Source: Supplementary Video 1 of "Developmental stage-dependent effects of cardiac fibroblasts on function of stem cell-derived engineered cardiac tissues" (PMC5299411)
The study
The authors build 3D cardiac tissue in fibrin-based hydrogel from mouse embryonic stem cell-derived cardiomyocytes (mESC-CMs) and ask whether the age of cardiac fibroblasts (CFs), fetal (E13.5) or adult mouse, matters for the tissue's structure and function, through co-culture or secreted factors.

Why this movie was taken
It belongs to the secreted-factor experiments. Micro-patches are nylon rings filled with 35 µl of hydrogel holding 70,000 purified mESC-CMs and no added fibroblasts. Live light microscopy in a heated, CO2-perfused chamber on culture day 14; no fluorescent marker, no stated electrical stimulation. Layout: top left, title text only; top right, unconditioned serum-free medium; bottom left, medium conditioned for 48 h by adult CFs; bottom right, medium conditioned by fetal CFs. Scale bars 100 µm. Frame interval and playback speed are not stated and no clock is printed. Overall brightness differs between the first and last frames; the paper does not explain this.

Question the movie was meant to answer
What spontaneous contractile activity do the micro-patches show in each medium, and does it differ between the three?

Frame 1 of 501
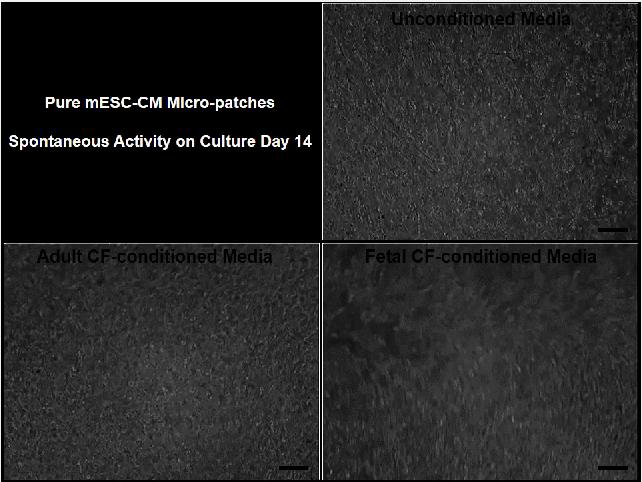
Each micro-patch is a small sheet of cardiac muscle: purified stem cell-derived cardiomyocytes held in fibrin gel, with no added fibroblasts. Mouse cardiomyocytes at this immature stage typically fire on their own. Pacemaker currents and calcium cycling bring the membrane to threshold, calcium entry triggers further release from the sarcoplasmic reticulum, and the sarcomeres shorten. Whether the patch beats as one depends on gap junctions passing the depolarisation from cell to cell, and on cells spreading and gripping the matrix so that their pull deforms it. The experiment asks whether factors secreted by adult or fetal fibroblasts alter this activity; with no stated pacing, any beat should arise within the tissue.

One still frame cannot show whether any patch is beating. After 14 days, the unconditioned patch contains many small, refractile, roundish profiles, suggesting cells that have spread little, some possibly dead. The adult-conditioned patch looks densely and finely granular. The fetal-conditioned patch shows short, roughly parallel streaks in its lower half. These could be elongated, aligned cells, or rounder cells smeared along one path because the tissue moved during the exposure. A single image cannot separate the two, so no difference in organisation should be read from it yet.

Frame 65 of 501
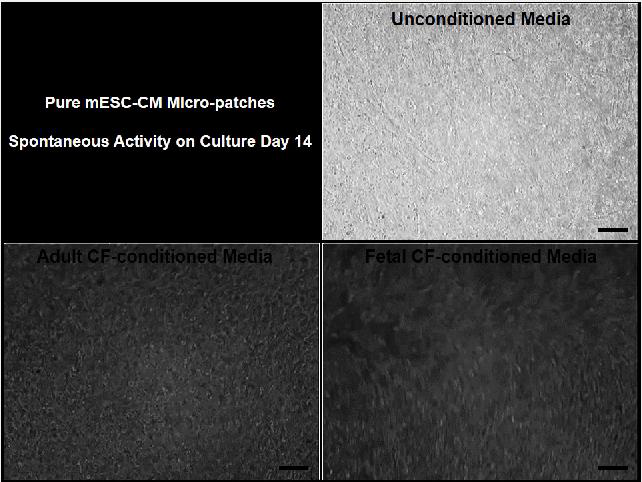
The unconditioned cardiomyocytes are twitching, but weakly and only in part of the patch. Once the clip starts moving, near frame 8, cells and strands in the left and upper-middle tissue are drawn toward a spot in the upper middle: tissue to its left slides toward it and tissue below rises. The pull reaches about 4 µm near that spot and less than 1 µm at the left margin, while the right third stays still. Each twitch develops within a few frames and lets go more slowly, as expected when calcium rises quickly and is cleared gradually. Four occur, peaking near frames 12, 30, 46 and 52, so the rhythm is irregular.

Some cells therefore fire, shorten and grip the fibrin, but the force is small and fails to engage the whole sheet. Poor coupling, few healthy myocytes or little sarcomere content could each explain this. The sudden brightening is probably a display change, not a tissue response.

Both conditioned patches are held as still, dim images, so their stillness is not quiescence. The fetal streaks could still be motion blur caught in that held image.

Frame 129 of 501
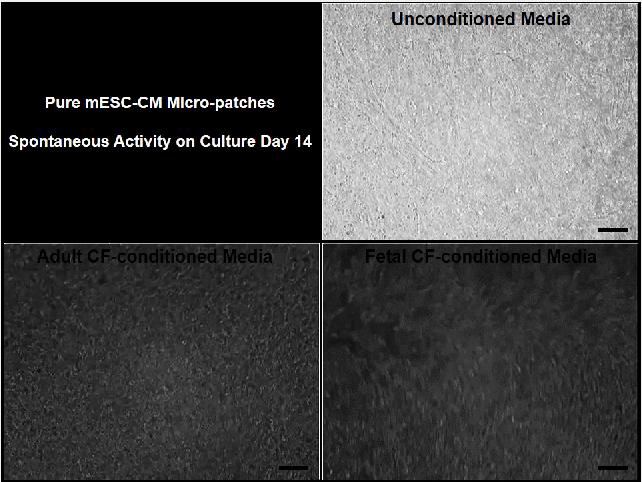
The unconditioned cardiomyocytes keep up their weak, local twitching. Four more twitches peak near frames 68, 86, 108 and 118, each again pulling the left and upper-middle tissue by at most about 4 µm toward the same spot before it springs back. The same resting position returns each time, which is elastic recoil of the fibrin rather than drift or cell migration. The pauses vary about twofold, from 10 to 22 frames, so whatever paces this region is unsteady: a small or poorly coupled pacemaker group, or an impulse that sometimes fails to spread, would both do this.

The right third remains still. Its cells may be dead, uncoupled, or firing without enough force to move the gel; movement alone cannot tell which.

The adult-conditioned patch is held until the last frames, then shifts by a few micrometres, too little and too late to interpret. The fetal-conditioned patch is still held, so the three media cannot yet be compared.

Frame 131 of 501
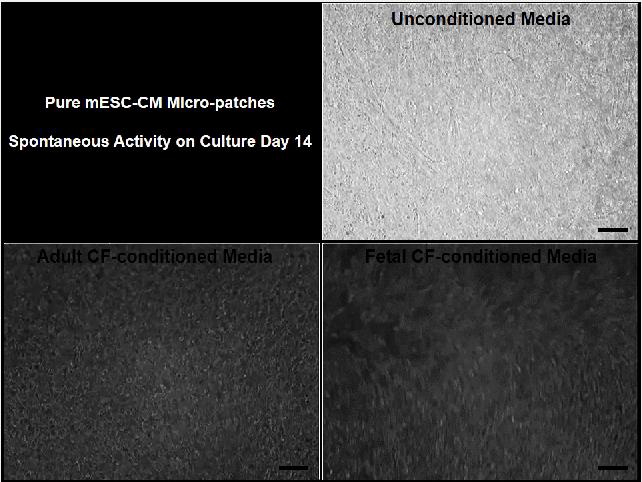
The adult-conditioned cardiomyocytes give the first sign of a patch-wide movement, probably a contraction. Cells across the visible tissue shift together in one abrupt step, most by roughly 10 µm or more, toward the patch's upper edge and somewhat to the left. The upper tissue moves farthest, by about 20 µm, and the lower tissue only by several micrometres. Such a shared, graded displacement fits many coupled cells shortening together, or this area being towed by a strongly beating region beyond the upper edge. Without the recoil, contraction cannot yet be told from relaxation, and because the clip has only just begun to move, a restart could add to the step. A return to a resting position would show that excitation, sarcomere shortening and matrix grip all work in this medium.

The unconditioned patch is between twitches, or just entering one, and the fetal-conditioned patch is still a held image. An interval this short does not rank the three media.

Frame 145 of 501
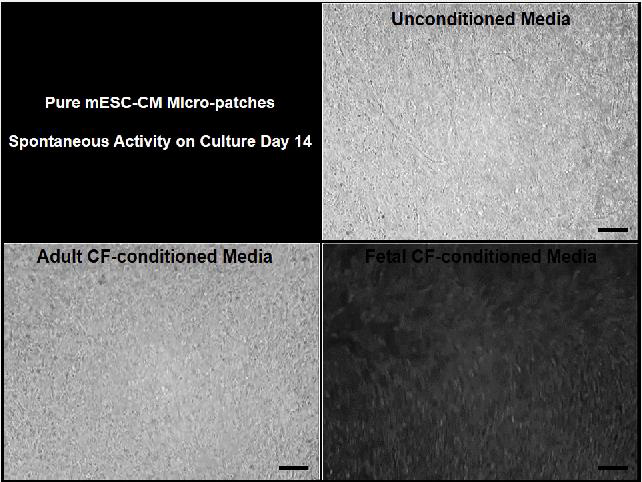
The adult-conditioned cardiomyocytes complete a beat. The tissue that had been pulled toward the upper edge recoils over the first three or four frames, by up to about 20 µm in the upper part, and then lies still for several frames in one resting position. Near the end the whole field starts to shift sideways and slightly upward again, the beginning of another contraction. Pull, recoil, pause and renewed pull are what coupled muscle in an elastic gel should do: calcium is cleared, the sarcomeres let go, the stretched fibrin brings the cells back, and the next spontaneous impulse follows. The earlier single jump was therefore probably the pull itself.

The patch brightens abruptly during the recoil without a change in cell pattern, so this is a display switch and not part of the beat.

The unconditioned patch gives one more weak twitch, near frame 132, confined to the same upper-middle and left tissue. Both patches are thus active, but the adult-conditioned tissue moves several times farther and over its whole visible area. The fetal-conditioned patch remains a held image.

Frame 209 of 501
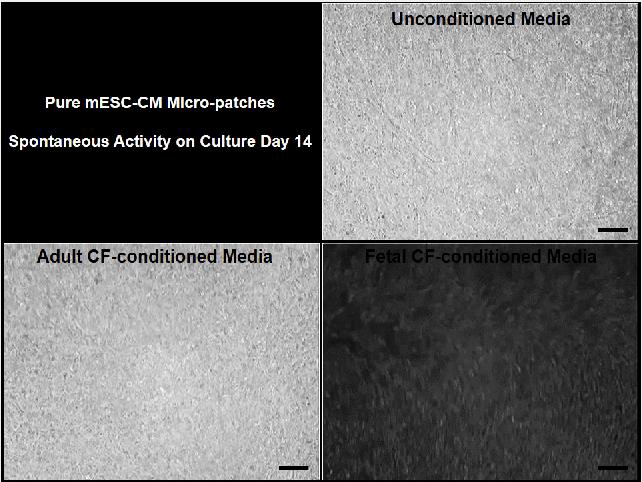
The adult-conditioned cardiomyocytes are beating steadily as a coupled sheet. Four contractions peak near frames 146, 166, 186 and 204, about 19 frames apart, and all visible parts of the patch take part in each one. The tissue first slides a little sideways, then is pulled sharply toward the upper edge, and recoils to the same place within about four frames before a pause. The mid-field shifts about 14 µm, the upper left about 20 µm and the lower right about 8 µm. The looping path suggests that regions pulling in different directions shorten one after another. The field also stretches slightly along the main axis, so much of its motion is probably towing by stronger muscle beyond the upper edge. The softened texture goes with the fast phase, when cells smear as they move.

The unconditioned patch twitches seven times, still only a few micrometres and only in its left and upper-middle part, but the spacing shortens and settles at 8 to 10 frames. Its pacemaker cells have probably found a steadier, faster rhythm, while recruitment of the rest of the sheet has not improved.

The fetal-conditioned patch is still held.

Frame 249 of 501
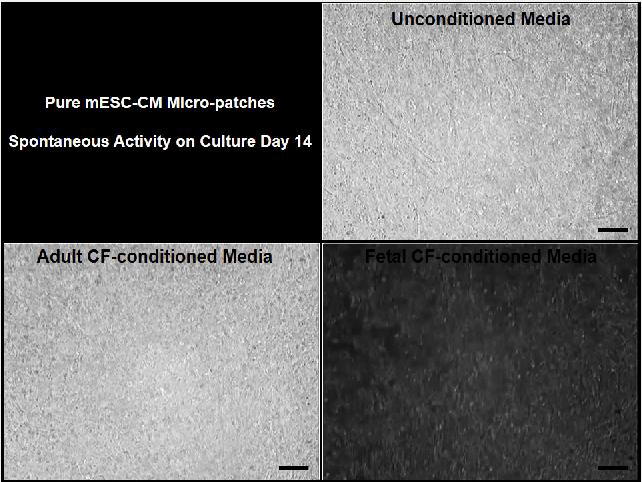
The adult-conditioned cardiomyocytes go on beating as one sheet, with two more contractions peaking near frames 226 and 246. Each draws the tissue about 14 µm toward the upper edge and lets it recoil to the same resting place, with amplitude unchanged. This steadiness implies that calcium stores refill between beats and that the impulse reaches the whole visible area each time.

The unconditioned patch gives two more weak, local twitches, near frames 210 and 216, and then its image is held at rest from about frame 224. Its later stillness is therefore the clip ending, not the tissue falling silent.

The fetal-conditioned patch finally moves at the very end. Its long streaks give way to compact bright points and shorter profiles as the tissue shifts about 17 µm away from the upper edge. Cells cannot change shape this fast, so the held image probably caught the tissue mid-movement, smearing each cell along its path, which makes cell alignment a poor explanation for the streaks. The shift could be recoil from a contraction, but with only one step, and at the start of the clip, a beat is not yet shown.

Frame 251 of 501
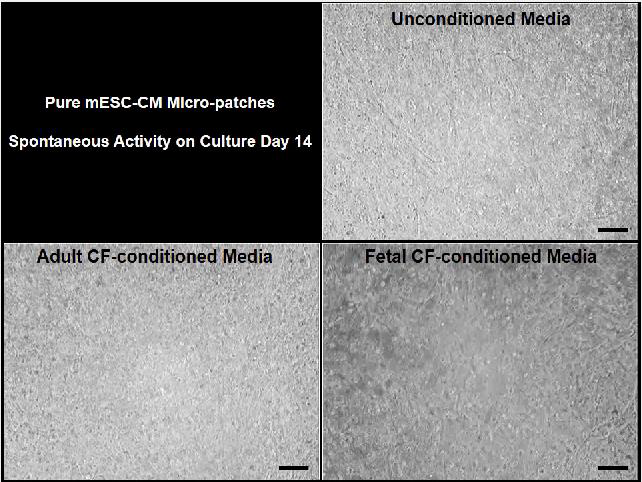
The fetal-conditioned tissue is probably relaxing from a contraction. Over this short step the whole field moves roughly 10 µm farther from the upper edge and back to the left, and individual cells become crisp, as expected when muscle slows near its resting position. A round, bright cell near the upper left edge sits lower along with everything around it, so this is shared movement and not a change in one cell. The display brightens in the same step, as it did for the other patches; a clip restart could add to the shift, so the next pull is needed to confirm a beat.

Now nearly still, the patch shows rounded cells at upper left and slender, oblique strands toward the right, probably spread cells or tensed matrix. Their direction differs from the earlier upright streaks, which strengthens the view that the streaks were moving cells.

The adult-conditioned patch is also finishing a recoil, moving about 5 µm back toward rest. The unconditioned image is held and gives no information.

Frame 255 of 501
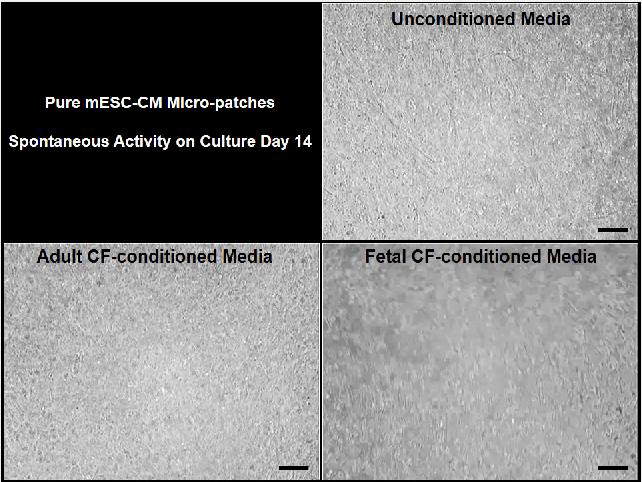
The fetal-conditioned cardiomyocytes contract strongly and together. The tissue rests with crisp cells just after the display switch; then, by the end of the interval, the whole visible field has been pulled about 20 to 25 µm toward the upper edge and somewhat to the right. The short upright streaks across the middle and lower parts are cells smeared along this path, since living cells could not realign so quickly. Nearly every part of the patch shifts in the same direction, as expected when gap junctions recruit neighbours and the cells grip the fibrin firmly, although strong muscle outside the view could tow some of it. The lower tissue appears displaced slightly before the rest, but the straight edge of that region looks like an image-update boundary, so it should not be read as a travelling activation wave.

The streaks resemble those in the earlier held image, which was therefore probably caught in the middle of a similar beat.

The adult-conditioned patch is resting between contractions, with only a slight sideways shift that may start the next one. The unconditioned image is held.

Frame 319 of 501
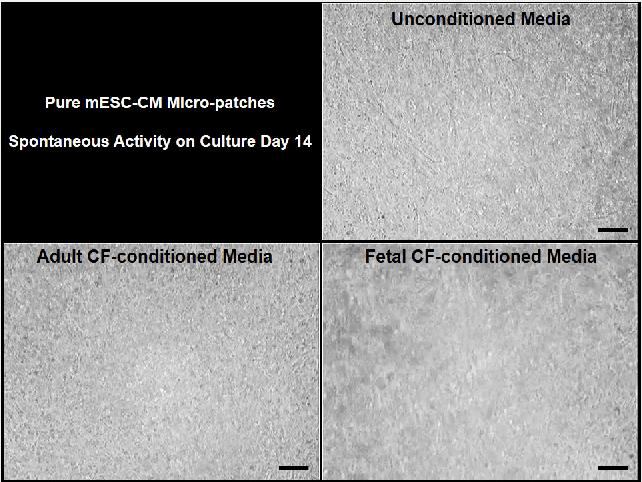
The fetal-conditioned cardiomyocytes beat fast and regularly as a coupled sheet. About ten contractions follow one another, roughly 7 frames apart, each pulling the whole field some 25 µm toward the upper edge and then letting it spring back to the same place. Hardly any rest separates them, so pacemaker firing, calcium release and re-uptake must all cycle quickly. The tissue smears during the fast phases and sharpens near rest, which is why compact bright cells, streaks and softened texture alternate. Since only three or four distinct images cover each beat, the true peak and any spread of activation are poorly resolved, and strong muscle beyond the view may tow part of the field.

The adult-conditioned cardiomyocytes beat over the same stretch but more slowly: four contractions, about 17 frames apart, of about 14 µm, with a clear pause after each. If the clips play at the same speed, the fetal-conditioned patch beats about two and a half times as often and moves farther.

The unconditioned image is held throughout, so its stillness here says nothing about that tissue.

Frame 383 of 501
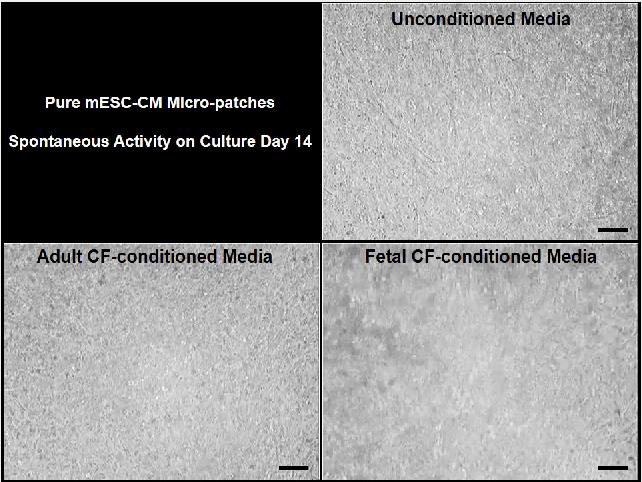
The fetal-conditioned cardiomyocytes keep contracting and relaxing as a coupled sheet, with nine more beats still about 7 frames apart. The dark areas near the patch's left side ride with the rest of the tissue, lying nearer the upper edge at each pull and lower at each recoil, along the same axis as the smeared cells. Repeated return to one resting place fits sarcomeres pulling on fibrin that springs back as calcium falls. The field moves mostly as a block and is not squeezed along this axis, so the strongest shortening probably lies outside the view; the displacement shows that the muscle is beating, but not how much each cell shortens.

The adult-conditioned cardiomyocytes also hold their rhythm: three full contractions peak near frames 330, 346 and 366, and a fourth is under way at the end. Their amplitude is steady at about 13 to 14 µm, a little over half the fetal-conditioned movement, with long pauses that the fetal-conditioned patch lacks.

The unconditioned image is still held. How the fibroblast factors might act cannot be read from motion.

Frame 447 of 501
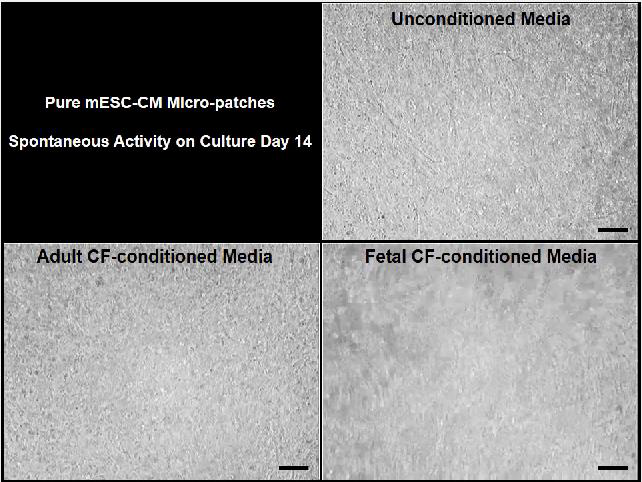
The fetal-conditioned cardiomyocytes go on beating as a coupled sheet with no sign of weakening. About eight contractions occur, and the tissue is still pulled some 20 to 30 µm at most of them, but the beats are now about 7.5 frames apart, roughly a tenth slower than before. Sustained amplitude suggests that calcium reloading keeps pace, while the small slowing probably reflects normal drift in pacemaker firing; a change in temperature or medium could do the same. The uneven order of sharp and smeared moments comes from sampling each beat only three or four times, so it is not evidence of arrhythmia.

The adult-conditioned cardiomyocytes make one more full contraction, near frame 384, and recoil to rest within a few frames. Their image is then held from about frame 392, so the stillness that follows is the clip ending and not the tissue stopping.

The unconditioned image is held as well. From here on only the fetal-conditioned patch can be followed, and comparison must rest on the stretches when each clip was running.

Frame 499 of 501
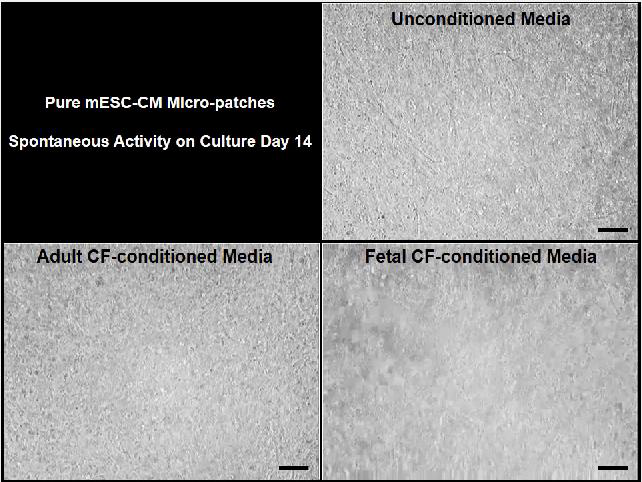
The fetal-conditioned cardiomyocytes are still beating together at the end of the movie. Seven more contractions follow at about 7.6 frames apart, each drawing the whole field toward the upper edge and releasing it, and the last image catches the tissue displaced again. Apparent quiet spells are successive images falling at similar phases of fast beats; no long diastolic pause occurs.

The other two images are held, so the comparison rests on earlier stretches. The unconditioned patch twitched weakly and locally, at first irregularly; the adult-conditioned patch beat as a sheet about every 18 frames; the fetal-conditioned patch beats as a sheet every 7 to 8 frames and moves farthest. Secreted factors therefore probably help recruit the whole sheet, through survival, coupling, sarcomere content or matrix grip, and movement cannot tell which. In other work, medium from adult fibroblasts slowed the firing of mouse stem cell-derived cardiomyocytes (PMC4736407), which could contribute to the slower adult-conditioned rhythm. With one patch per medium, the ranking is an example.

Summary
Each micro-patch is purified cardiomyocytes in fibrin. Spontaneous excitation should raise calcium and shorten sarcomeres, gap junctions should spread the signal, and matrix grip should turn it into tissue movement. The three clips run in overlapping turns and are otherwise held as still images: unconditioned about frames 8–222, adult-conditioned about 128–391, fetal-conditioned about 249–499. Stillness outside these stretches means nothing.

The unconditioned cardiomyocytes twitched 18 times between 12 and 216, drawing the left and upper-middle tissue at most about 4 µm toward one spot while the right third stayed still. Pauses first varied from 6 to 22 frames, then settled near 8.

The adult-conditioned cardiomyocytes beat as one sheet, 15 contractions from 130 to 384, about 18 frames apart. Tissue moved about 14 µm toward the upper edge, recoiled within about four frames and paused.

The fetal-conditioned cardiomyocytes also beat as one sheet, about 34 contractions from 255 to 494, each moving the tissue some 25 µm with almost no pause. Spacing lengthened from about 7 frames to about 7.6.

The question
The movie answers this well for these three patches. All are spontaneously active, and they differ. The unconditioned patch shows weak, local twitching that fails to engage the whole sheet (12–216). The adult-conditioned patch contracts across its visible area at a slow, steady rhythm (130–384). The fetal-conditioned patch does so about two and a half times as often, if the clips share a playback speed, and with larger movement (255–499). Once steady, the unconditioned twitches come nearly as often as the fetal-conditioned beats, so the clearest effect of either conditioned medium is on how much tissue moves, not on whether cells fire.

Rates can be given only per frame, because the playback speed is unknown. Displacement is not shortening: the conditioned fields move largely as blocks, probably towed in part by muscle outside the view. One patch per medium gives no measure of variability.

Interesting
First, rate and recruitment separate. The unconditioned patch reaches a fast rhythm yet moves only part of its tissue, while the adult-conditioned patch is slow but moves as a whole. Weak coupling or cell loss, rather than failed pacemaking, may limit the unconditioned sheet. In human stem cell-derived cardiomyocytes, fibroblast-conditioned medium raised contractile strain without changing spontaneous rate (PMC12141862), while medium from adult fibroblasts slowed mouse stem cell-derived cardiomyocytes (PMC4736407). My confidence is moderate. Calcium or voltage mapping with connexin-43 and viability staining would test it.

Second, the adult-conditioned tissue traces a loop in each beat, first sideways and then sharply toward the upper edge. Regions that pull in different directions probably activate in sequence, so the loop may reflect the spread of excitation around the ring. My confidence is moderate to low. Wide-field, high-speed voltage imaging of the whole patch would show the origin and direction.

Third, the unconditioned twitches change from irregular to regular and faster within one clip. One pacemaker group may have captured others, or warming or the light could have sped it up. My confidence is low. Longer recordings at controlled temperature, with calcium imaging, would separate these.

